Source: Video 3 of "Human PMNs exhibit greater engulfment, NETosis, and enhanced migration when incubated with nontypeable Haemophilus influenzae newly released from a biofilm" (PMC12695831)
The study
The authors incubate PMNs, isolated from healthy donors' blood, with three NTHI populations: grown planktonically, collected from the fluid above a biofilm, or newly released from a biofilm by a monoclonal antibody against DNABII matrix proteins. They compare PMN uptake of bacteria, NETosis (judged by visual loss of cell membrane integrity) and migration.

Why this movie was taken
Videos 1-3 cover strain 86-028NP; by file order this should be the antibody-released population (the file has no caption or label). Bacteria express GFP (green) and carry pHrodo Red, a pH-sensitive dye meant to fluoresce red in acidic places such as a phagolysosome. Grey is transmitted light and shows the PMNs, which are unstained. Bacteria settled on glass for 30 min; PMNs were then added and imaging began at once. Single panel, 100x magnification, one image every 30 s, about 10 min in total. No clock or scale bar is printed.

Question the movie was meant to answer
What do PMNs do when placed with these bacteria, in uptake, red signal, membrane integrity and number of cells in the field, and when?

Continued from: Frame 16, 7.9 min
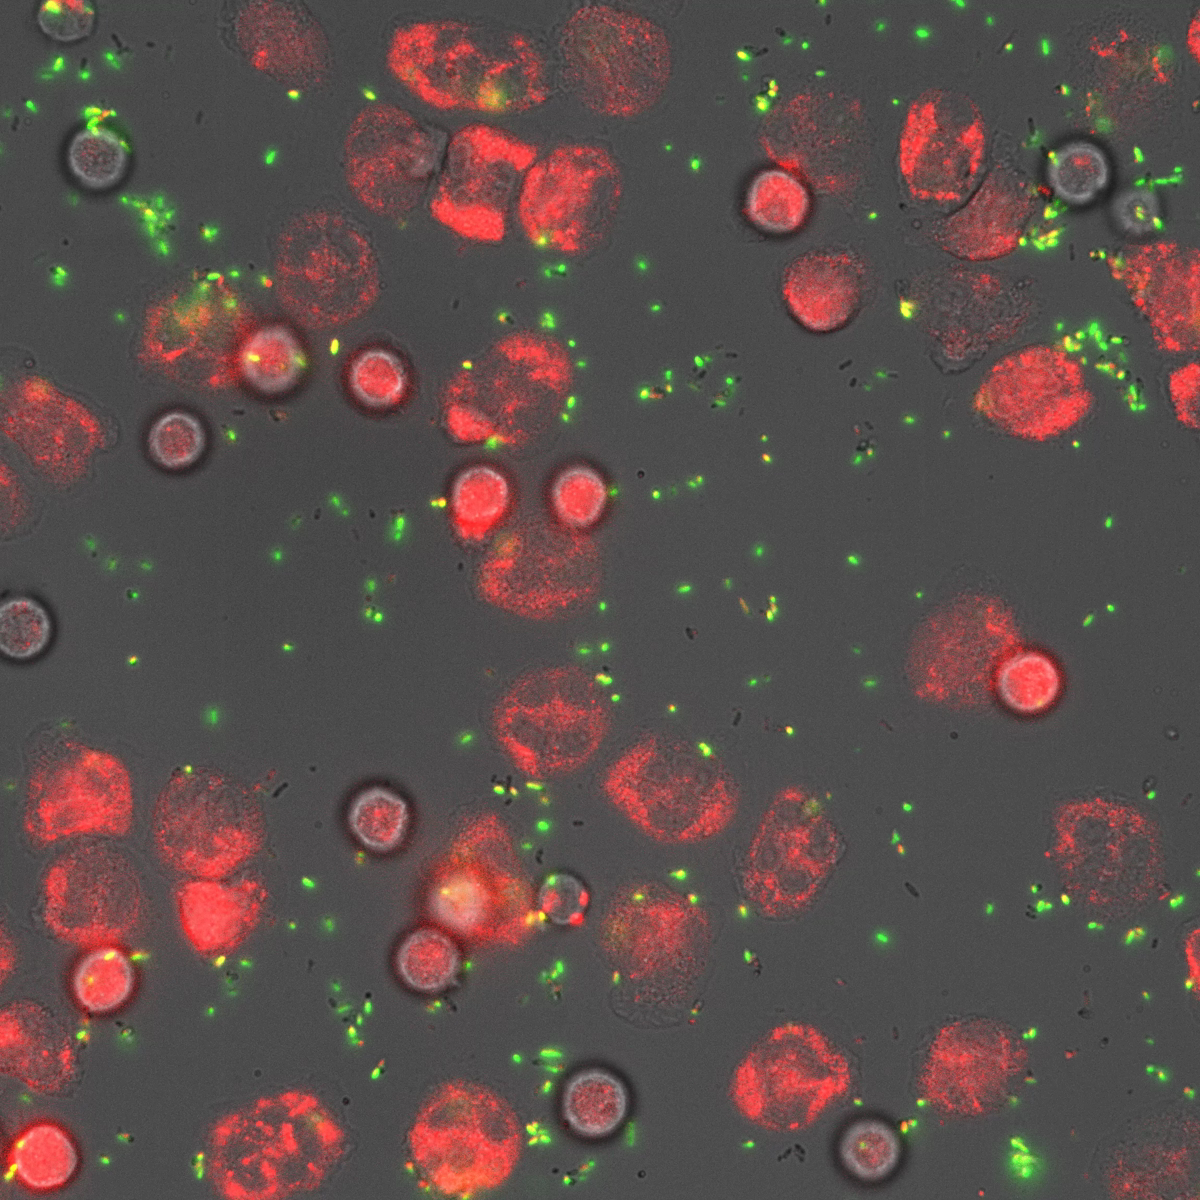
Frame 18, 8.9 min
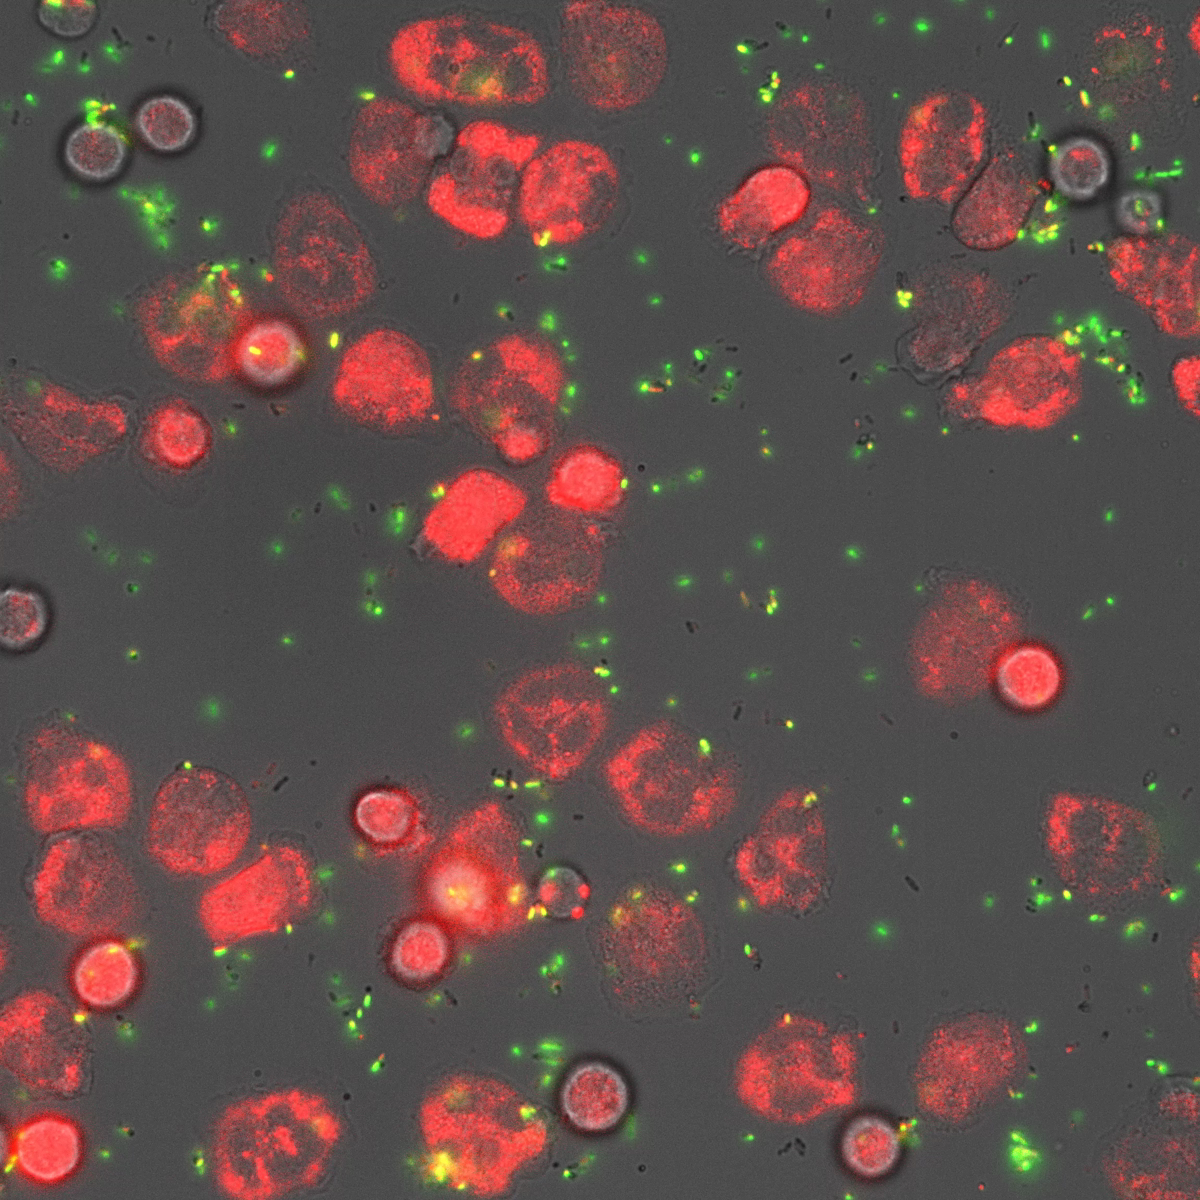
Neutrophils are still losing membrane integrity. A red cell near the upper-left ghosts, round at 8.4 min, has collapsed, and the one already flattened against the left-hand ghosts has spread further. The red pair above the central ghost became angular or began to lose its refractile rim, and two upper-right red cells spread, one after growing a ruffled fringe at 8.4 min. Freshly collapsed cells keep an intense red, so the dye is probably bound to cell contents rather than dissolved in cytosol that would escape. Its evenness says little, because the brightest cells have reached the top of the display range.

Others are catching up: a round cell above the lower-middle ghost, which had been reddening steadily since about 6 min, grew half as bright again in the last 60 s and put out a fringe. The red cell on the right-hand ghost remains round, again separating reddening from rupture.

One bottom ghost now overlaps bacteria that had lain just beside it, and the cluster long present at its lower edge brightens in both labels. A spreading remnant catching rods explains this better than phagocytosis, though NET trapping needs DNA staining. The small spotted cell survives without haze and its spots are bright, but they sit at its rim, so surface attachment remains possible. Many rods stay free.

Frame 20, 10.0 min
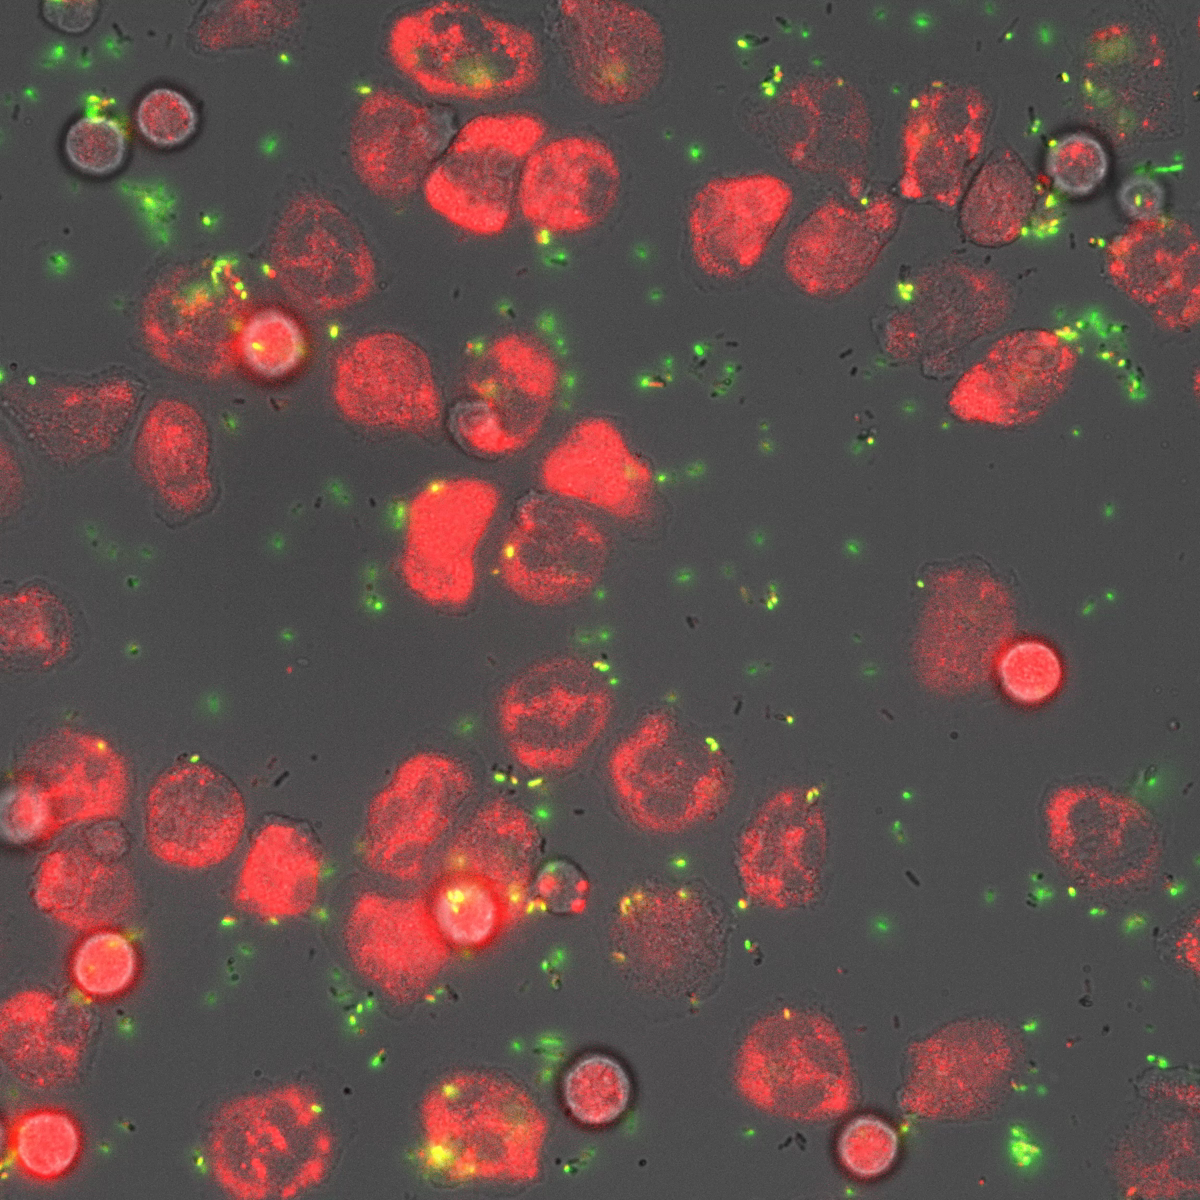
Neutrophil lysis is still going at the end of the movie: about 46 collapsed cells now outnumber the 14 or so that remain round by roughly three to one. Five more failed within about 30-60 s: the red cells above and below the lower-middle ghost, one beside the left-hand ghost, the round cell above the central ghost, and the left-edge cell. That last cell was only faintly red at 8.9 min, fringed at 9.5 min and flat by 10.0 min, so strong reddening is not an obligatory step.

In the collapsed cell above the lower-middle ghost, a compact red core opened into broad folded bands. This probably reflects dye on a swelling, unfolding nucleus, although granule material is not excluded.

The round cell on the right-hand ghost has stayed unruptured for over six minutes since its first haze. Three other intact red cells overlap double-labelled rods, plausibly uptake but possibly attachment. Many bacteria remain free, their late blur being probably a focus shift, so lysis, not demonstrated engulfment, dominates these ten minutes; without a DNA stain, NETosis remains unproven.

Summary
Neutrophils normally adhere, crawl and engulf bacteria into phagosomes, which in human neutrophils stay alkaline for about 30 min (PMC6405516). Here they mostly lose membrane integrity instead. At 0.0 min about a dozen mostly round cells sit among settled rods. By 1.6 min a few have abruptly swollen, lost their refractile edge and become granular ghosts, and at least ten more follow by 3.2 min. From 4.7 min lysis is a wave. Many cells gain a red haze that brightens before collapse, some shed a ruffled fringe, and others rupture with little prior reddening. The delay from first haze to collapse ranges from about 30 s to more than six minutes. New cells keep settling and often redden soon after landing. By 10.0 min ghosts outnumber the remaining round cells about three to one, and most of the round ones are red. Many ghosts grow redder and some show bands and folds, which fits dye binding exposed nuclear or granule material. Many rods stay free and in place, and few cells offer plausible uptake.

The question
Partly answered. Membrane failure is clear: it starts by 0.5 min, is widespread by 4.7-6.3 min and dominates at 10.0 min. Red rises inside intact and collapsed cells throughout, but its diffuse pattern rarely matches GFP rods, and free bacteria were already red at 0.0 min, so it cannot be read simply as phagosome acidification. Nor would missing red exclude uptake this early. Uptake appears infrequent but is unresolved; the best candidate is one small, haze-free cell whose red spots brighten from about 3 min. Total cells, including ghosts, rise from about 13 to about 60, mainly by settling from above; I saw no clear crawling. NETosis by the authors' membrane criterion fits, but chromatin release is unproven, and lysis is faster than the 10-60 min reported for NETs with other live bacteria (PMC5423591). Neutrophils also collapse in companion Videos 1, 4 and 9, so lysis itself is not peculiar to this movie. In Video 1 they collapse almost without red, so strong red is not needed for lysis.

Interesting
First, many newcomers redden within about 30-90 s of landing, but some cells carrying rods take two to five minutes, so contact with rods does not set the timing. Soluble bacterial products, material from ruptured neighbours, the glass or imaging light could drive this. The timing is fairly certain, the cause is not. Test bacteria-free, supernatant-only and low-light controls, and previously unilluminated fields.

Second, the cell touching the right-hand ghost shows haze at 3.7 min, is strongly red by 5.3 min and is still round at 10.0 min. Dye entry may precede rupture through small pores, perhaps gasdermin D, whose pores alone do not rupture a cell without NINJ1 (PMC12547243). The separation is well supported, the pore is a guess. Test with impermeant dyes of different sizes and gasdermin or NINJ1 inhibition.

Third, free rods fade steadily in red, to about 40% by 6.3 min with GFP unchanged, while neutrophils redden. Dye may leave bacteria and bind dead-cell contents. However, rods in Video 1 lose about two-thirds of their red while its ghosts gain little, so bleaching or simple dye loss could suffice, and confidence in a transfer is low. Test raw intensities, unlabelled bacteria, washed-off dye added to lysed neutrophils, and a DNA stain with citrullinated histone labelling.

